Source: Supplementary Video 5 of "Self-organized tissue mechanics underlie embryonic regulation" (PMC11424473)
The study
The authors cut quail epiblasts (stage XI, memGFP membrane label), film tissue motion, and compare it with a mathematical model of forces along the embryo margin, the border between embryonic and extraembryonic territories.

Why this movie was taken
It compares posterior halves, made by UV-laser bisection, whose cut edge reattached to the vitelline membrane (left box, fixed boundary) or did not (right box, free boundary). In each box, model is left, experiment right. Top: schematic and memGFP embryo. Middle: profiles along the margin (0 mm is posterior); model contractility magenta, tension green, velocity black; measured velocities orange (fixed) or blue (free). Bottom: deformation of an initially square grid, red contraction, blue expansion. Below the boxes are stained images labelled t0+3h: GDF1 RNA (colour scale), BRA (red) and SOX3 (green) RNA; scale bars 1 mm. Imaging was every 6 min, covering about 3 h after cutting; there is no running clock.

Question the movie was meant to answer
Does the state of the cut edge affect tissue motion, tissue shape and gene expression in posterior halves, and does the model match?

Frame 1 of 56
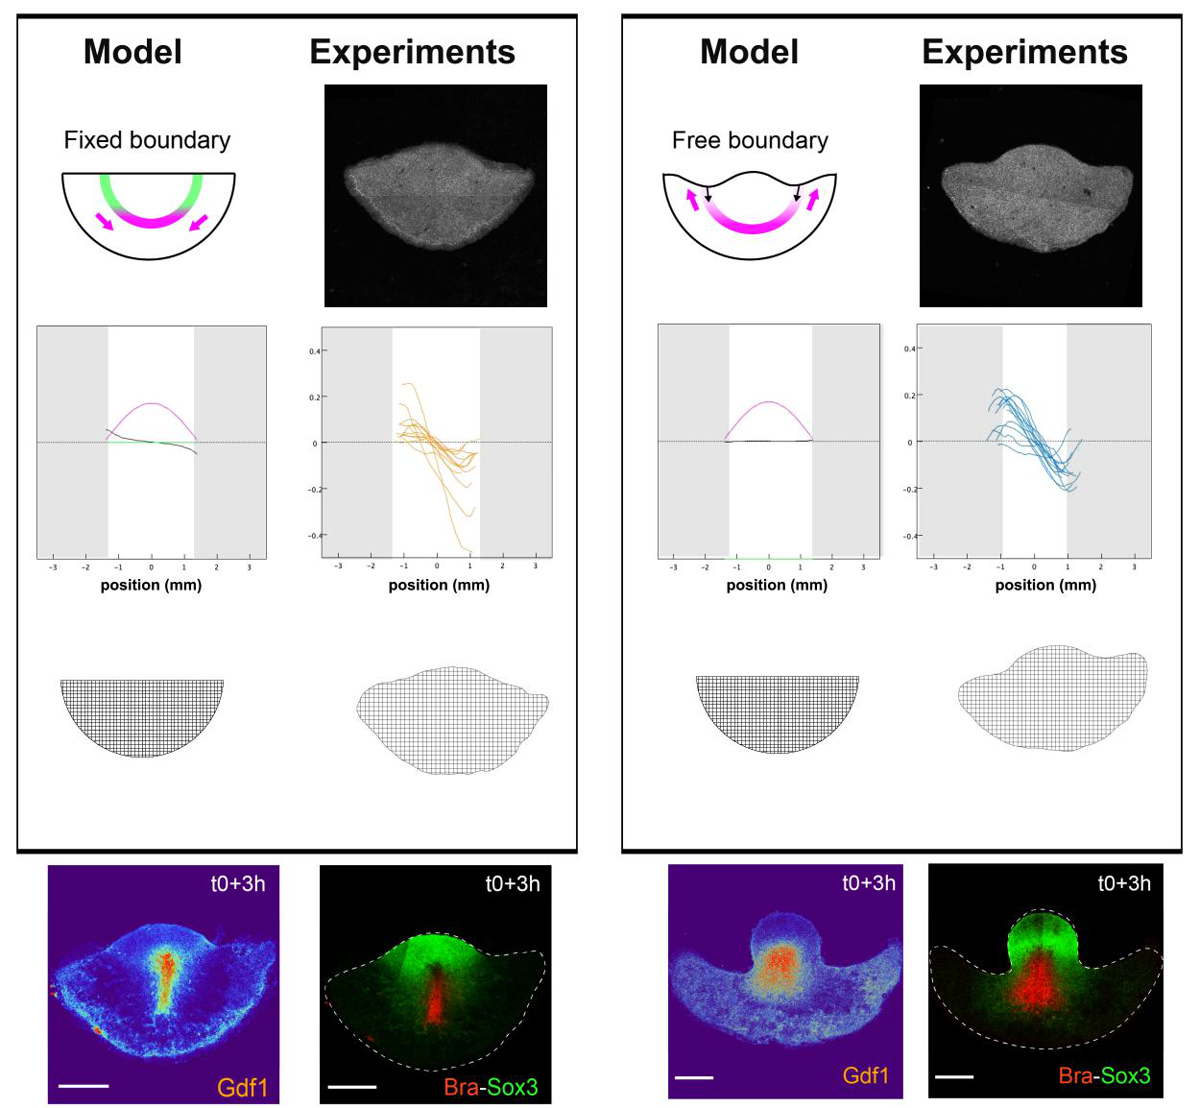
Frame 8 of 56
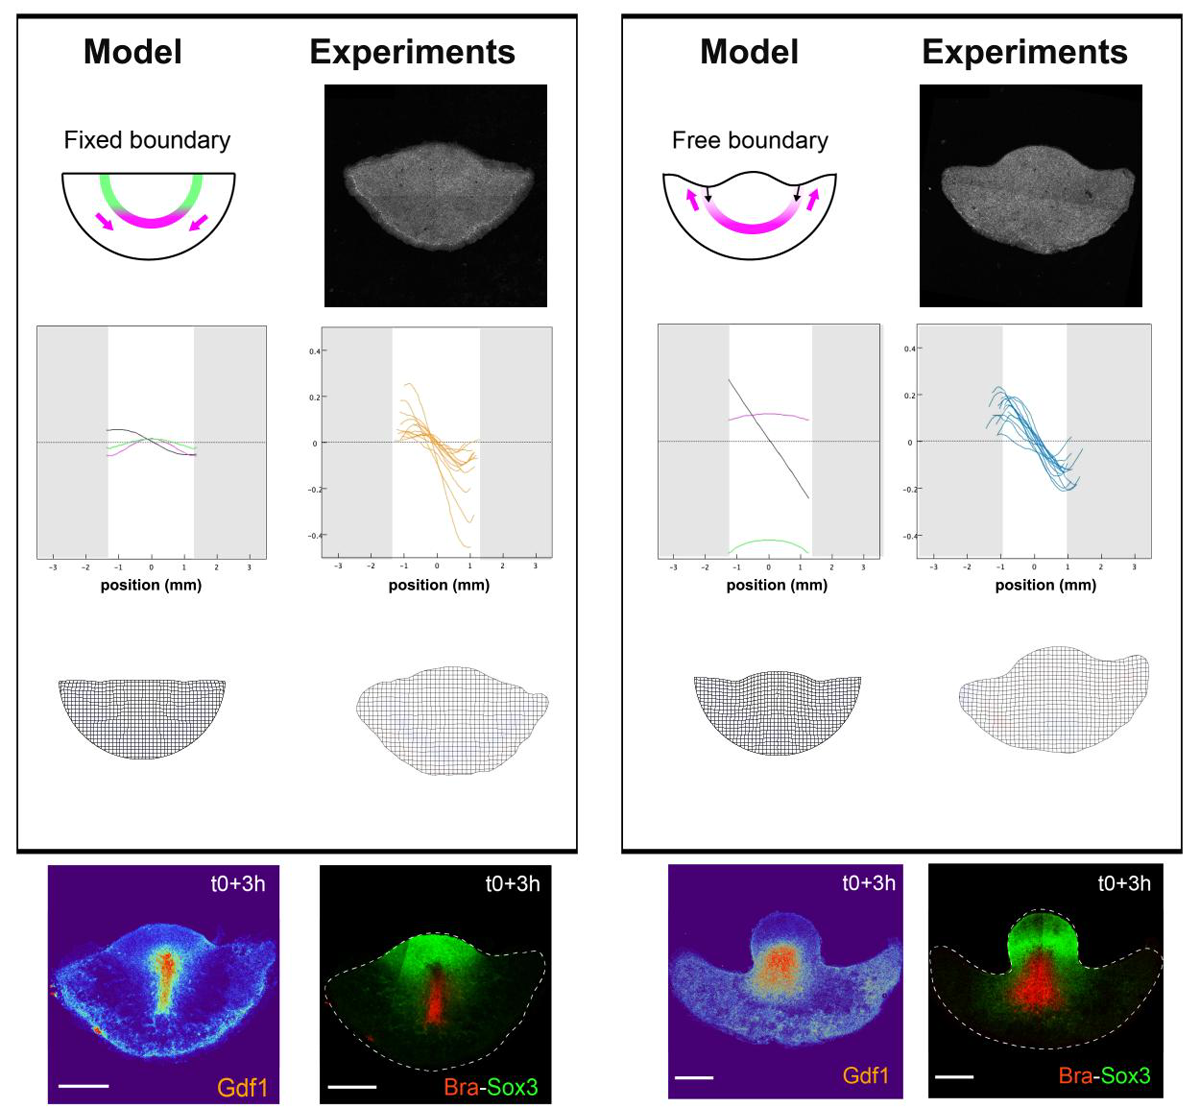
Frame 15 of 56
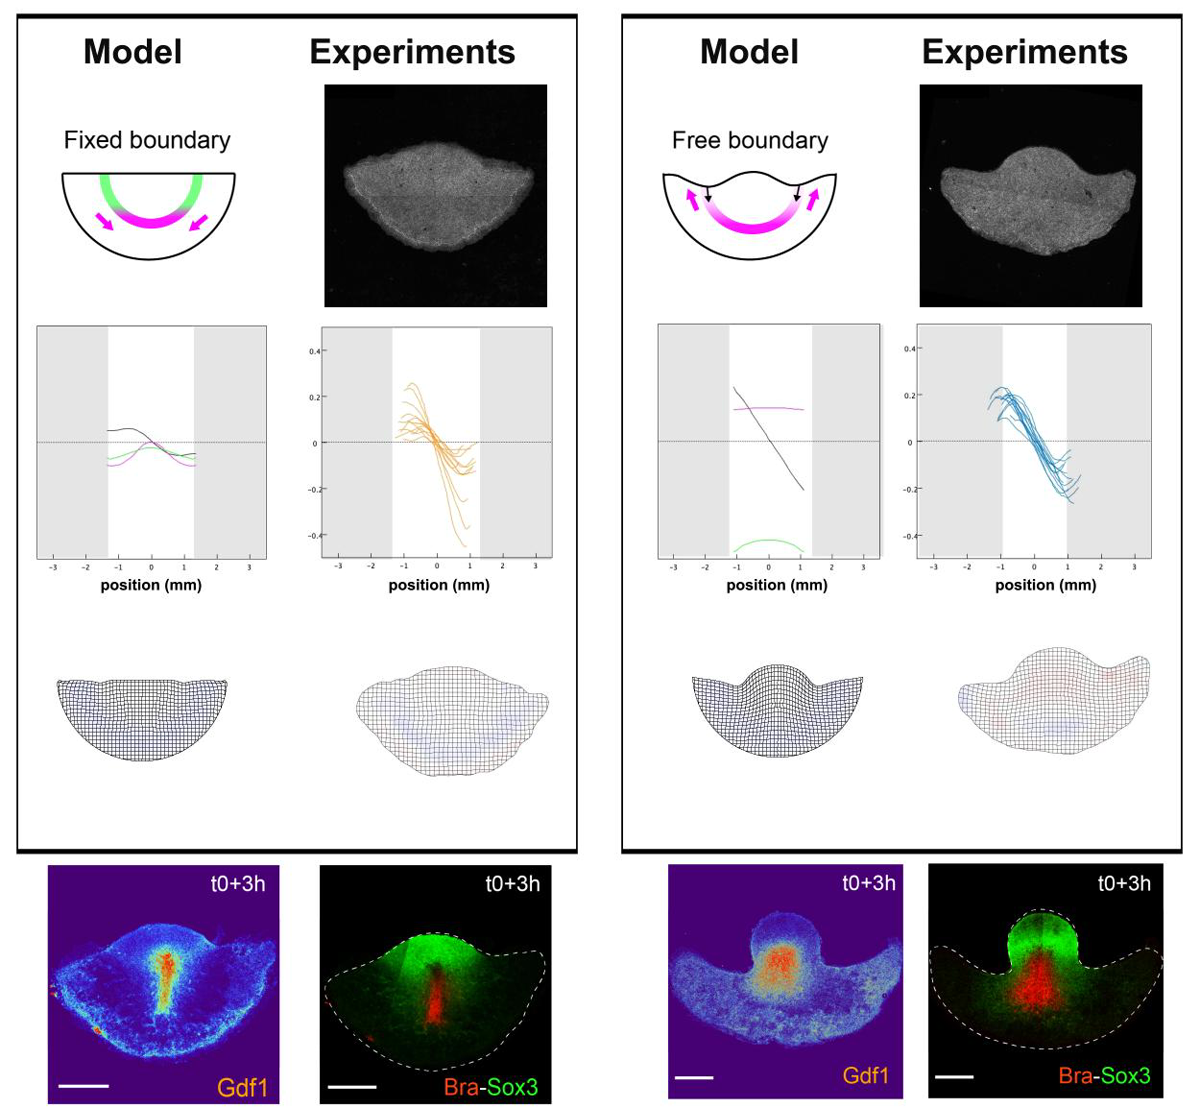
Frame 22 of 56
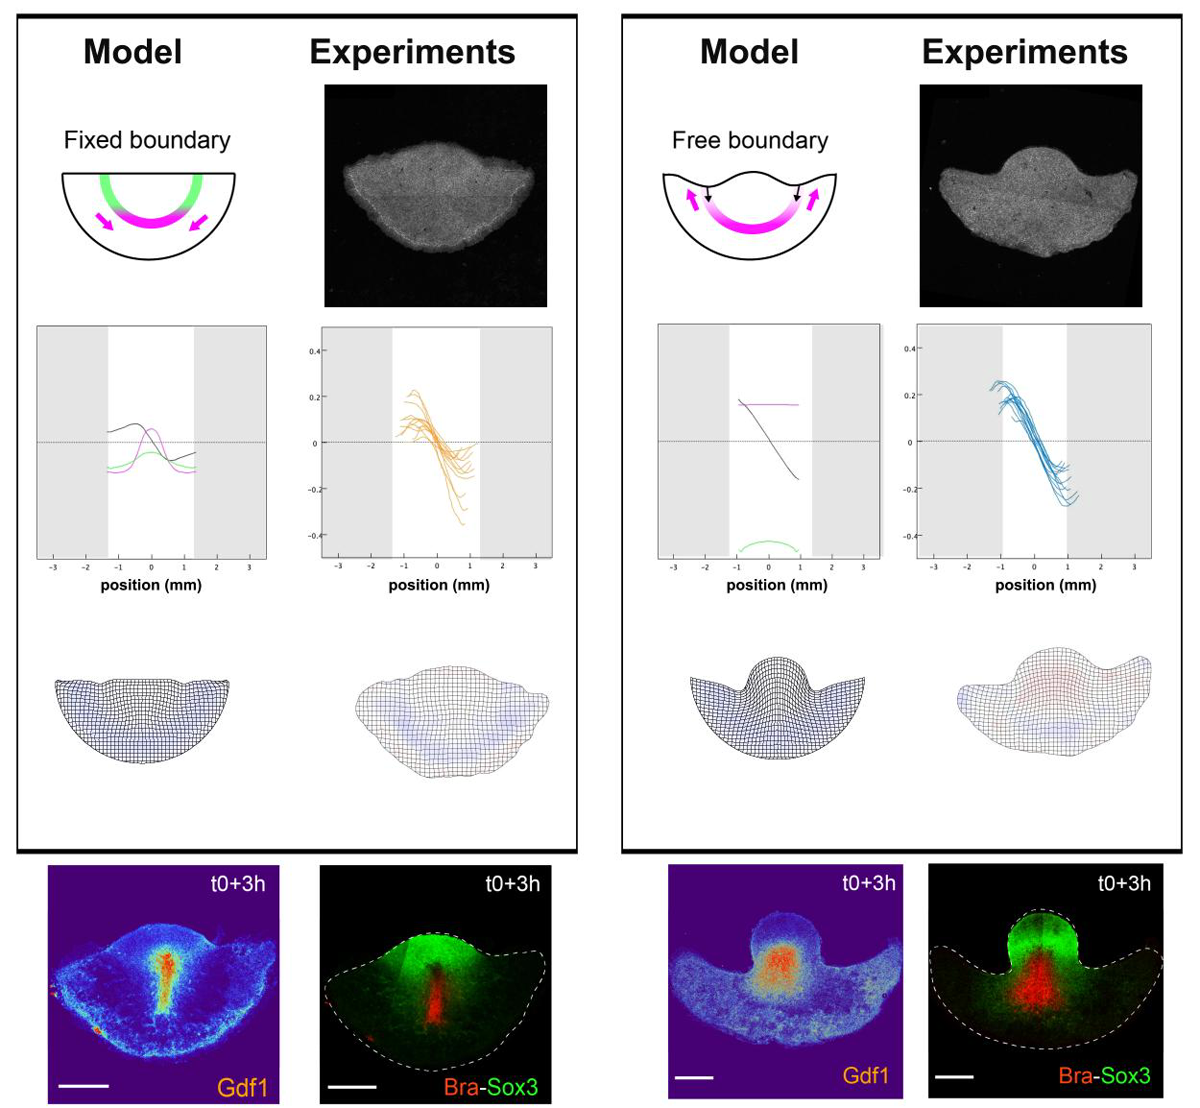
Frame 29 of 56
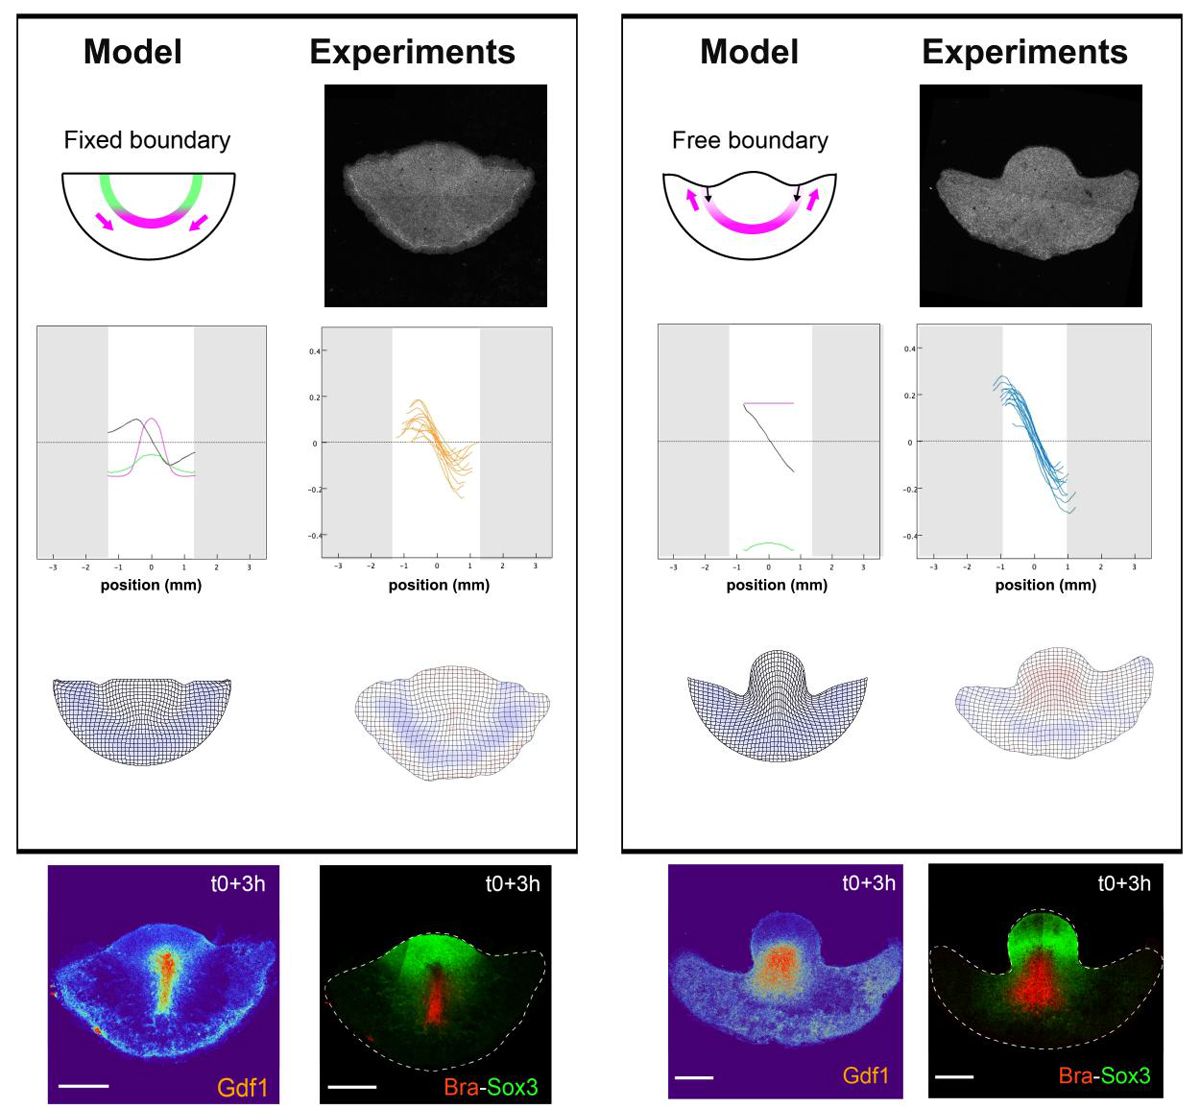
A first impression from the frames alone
Embryo-to-embryo spread collapses from opposite directions over a similar time. Seen: at the start the fixed and free families overlap and both are scattered. Over the first 1 to 1.5 h the slow free embryos speed up and bundle by about frames 21-27, whereas the fast fixed embryos slow and cluster by about frames 36-43. Inference: the half may settle into one of two stable flow states chosen by the edge, with the settling time reporting the delay of the tension feedback. The spread at frame 1 would then reflect different starting points, and the collapse would be a stronger test of the feedback than the final means.

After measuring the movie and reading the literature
Cut embryo halves differ at first, then align
Speeds differ widely between cut quail embryo halves at first and less so later; in the held-edge group most of this is two or three of about twelve embryos whose cut ends are still sliding and then stop, which fits late re-sticking of the edge to the membrane, although the sticking time of these embryos was not recorded.

The test that would settle this, aligning every attached half to the moment its edge sticks, could not be run, because the movie and paper give no sticking times for the plotted embryos. What follows is therefore a description and a best reading.

When a quail epiblast is cut in half, the posterior piece goes on pulling tissue along its margin towards the future primitive streak. The first reader saw scattered speeds, then bundling from opposite directions, and proposed two stable flow states with a settling time set by tension feedback.

The pattern is partly there. In the fixed group absolute spread falls from 0.055 to 0.030 mm/h, but contraction speed first rises and then falls, and relative spread goes from 0.84 to 0.44 and back to 0.70. About three faster embryos remain apart at the end. Early spread comes mainly from 2 of about 12 traces at frame 1 and 3 at frame 21. In the free group about 4 of 13 slow embryos catch up by frame 21, with no further tightening; that panel is frozen after about frame 42.

The fast 'fixed' embryos do not behave as if their edge were held. In 2 of 2 at frame 1 and 3 of 3 at frame 21 the cut ends slide, at up to 0.25 and 0.48 mm/h; by frame 41 ends have almost stopped. In the paper, 2 of 2 kymographs with marked reattachment show broad contraction that narrows afterwards, at about 1.4 h in a sector and 2.5-3 h in a half (Extended Data Fig. 6). Late sticking in a few embryos is thus the simplest account. Several results go against it or limit it: the one displayed fixed embryo looks held throughout, slow embryos' ends also move, and some early curves are offset as if the whole piece drifted. That stopping means adhesion is inferred.

Handling differed too: fixed halves were cooled for an hour, free halves filmed at once. Six uncut embryos also lose relative spread (0.39 to 0.21, later between 0.33 and 0.17), but their absolute spread does not fall over frames 1-49, whereas that of free halves does early. They are whole embryos read at 1 mm, not 0.5 mm, so this control is loose.

The model does not supply the proposed clock. It imposes a no-slip edge from the start with tau = 0.5 h, and its fixed velocity rises to a plateau, opposite to the fast embryos. About 12 traces against n = 6 in Fig. 4f is a further caution.

Feedback may still pull embryos together once the edge is held; this remains untested. The likely cause is already in the source paper; only the spread over time is unreported there.

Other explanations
A. Two attractors chosen by the edge, settling time reporting tension-feedback delay (first reader). For: the groups separate; free CV falls by about frame 21; free absolute SD also falls early (0.047 to 0.030), which uncut embryos do not show over frames 1-49. Against: fixed C is still falling and its CV rises to 0.70 at the end; free spread stops falling after frame 21; the fixed model rises instead of falling; the boundary may itself be changing. About 15%.
B. Handling and staging: rigid rotation or drift, rewarming after cooling, imperfect t0. For: offset curves in both panels at frame 1; slow curves in both panels speed up; Methods. Against: rigid motion does not explain a changing slope at 0 mm. Main cause 20%, contributor likely; it is the leading ordinary account for the 4 of 13 slow free curves, untested.
C. Display or pooling. About 12 orange traces against n = 6 in Fig. 4f; six smaller attached sectors exist (Fig. 4s), so pooling is possible but unproved. Frozen free panel after frame 42. Smoothing cannot be checked without raw velocities. About 5% as main cause.
D. Canalization by feedback on top of reattachment: compatible, not isolated by these data.

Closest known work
PMC11424473 (source, opened) is nearest: an attached posterior sector contracts along its whole margin and then narrows after reattachment (Ext. Data Fig. 6c), and end states depend on the boundary. Same: the likely cause. Left over as new: only the description of spread over time, which the paper does not quantify, with no tested mechanism.
PMC12137940 (passages opened): chick gastrulation flows vary between embryos while Lagrangian features stay robust; no cut-edge convergence.
PMC10699781 (passages opened): active-stress instability model, gastrulation modes depend on initial conditions and an ingression parameter; no variance collapse after cutting.
PMC9490332 and PMC13547755 (search abstracts only): blastoderm edge adhesion to the vitelline membrane; not flow spread.

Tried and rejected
Not runnable: alignment to reattachment time, fitted per-embryo relaxation times and unsmoothed velocities (no source data). Automated tracing is acceptable for early fixed frames but merges overlapping curves later. Skeleton endpoints give false ends at crossings, so end speeds were hand-read from gridded panels. A first ink statistic missed the faint steep lines of fast embryos and gave little early fixed collapse (SD 0.032 at frame 1, up to 0.069 at 19, 0.026 at 55); replaced by the low-threshold, slope-corrected version. The start value of the fixed spread therefore depends on the method; the late fall and the CV rebound appear in both. My earlier claim that free-edge bundling matches uncut embryos was narrowed: it holds for relative, not absolute, spread. Search for reduced between-embryo variability found nothing closer.

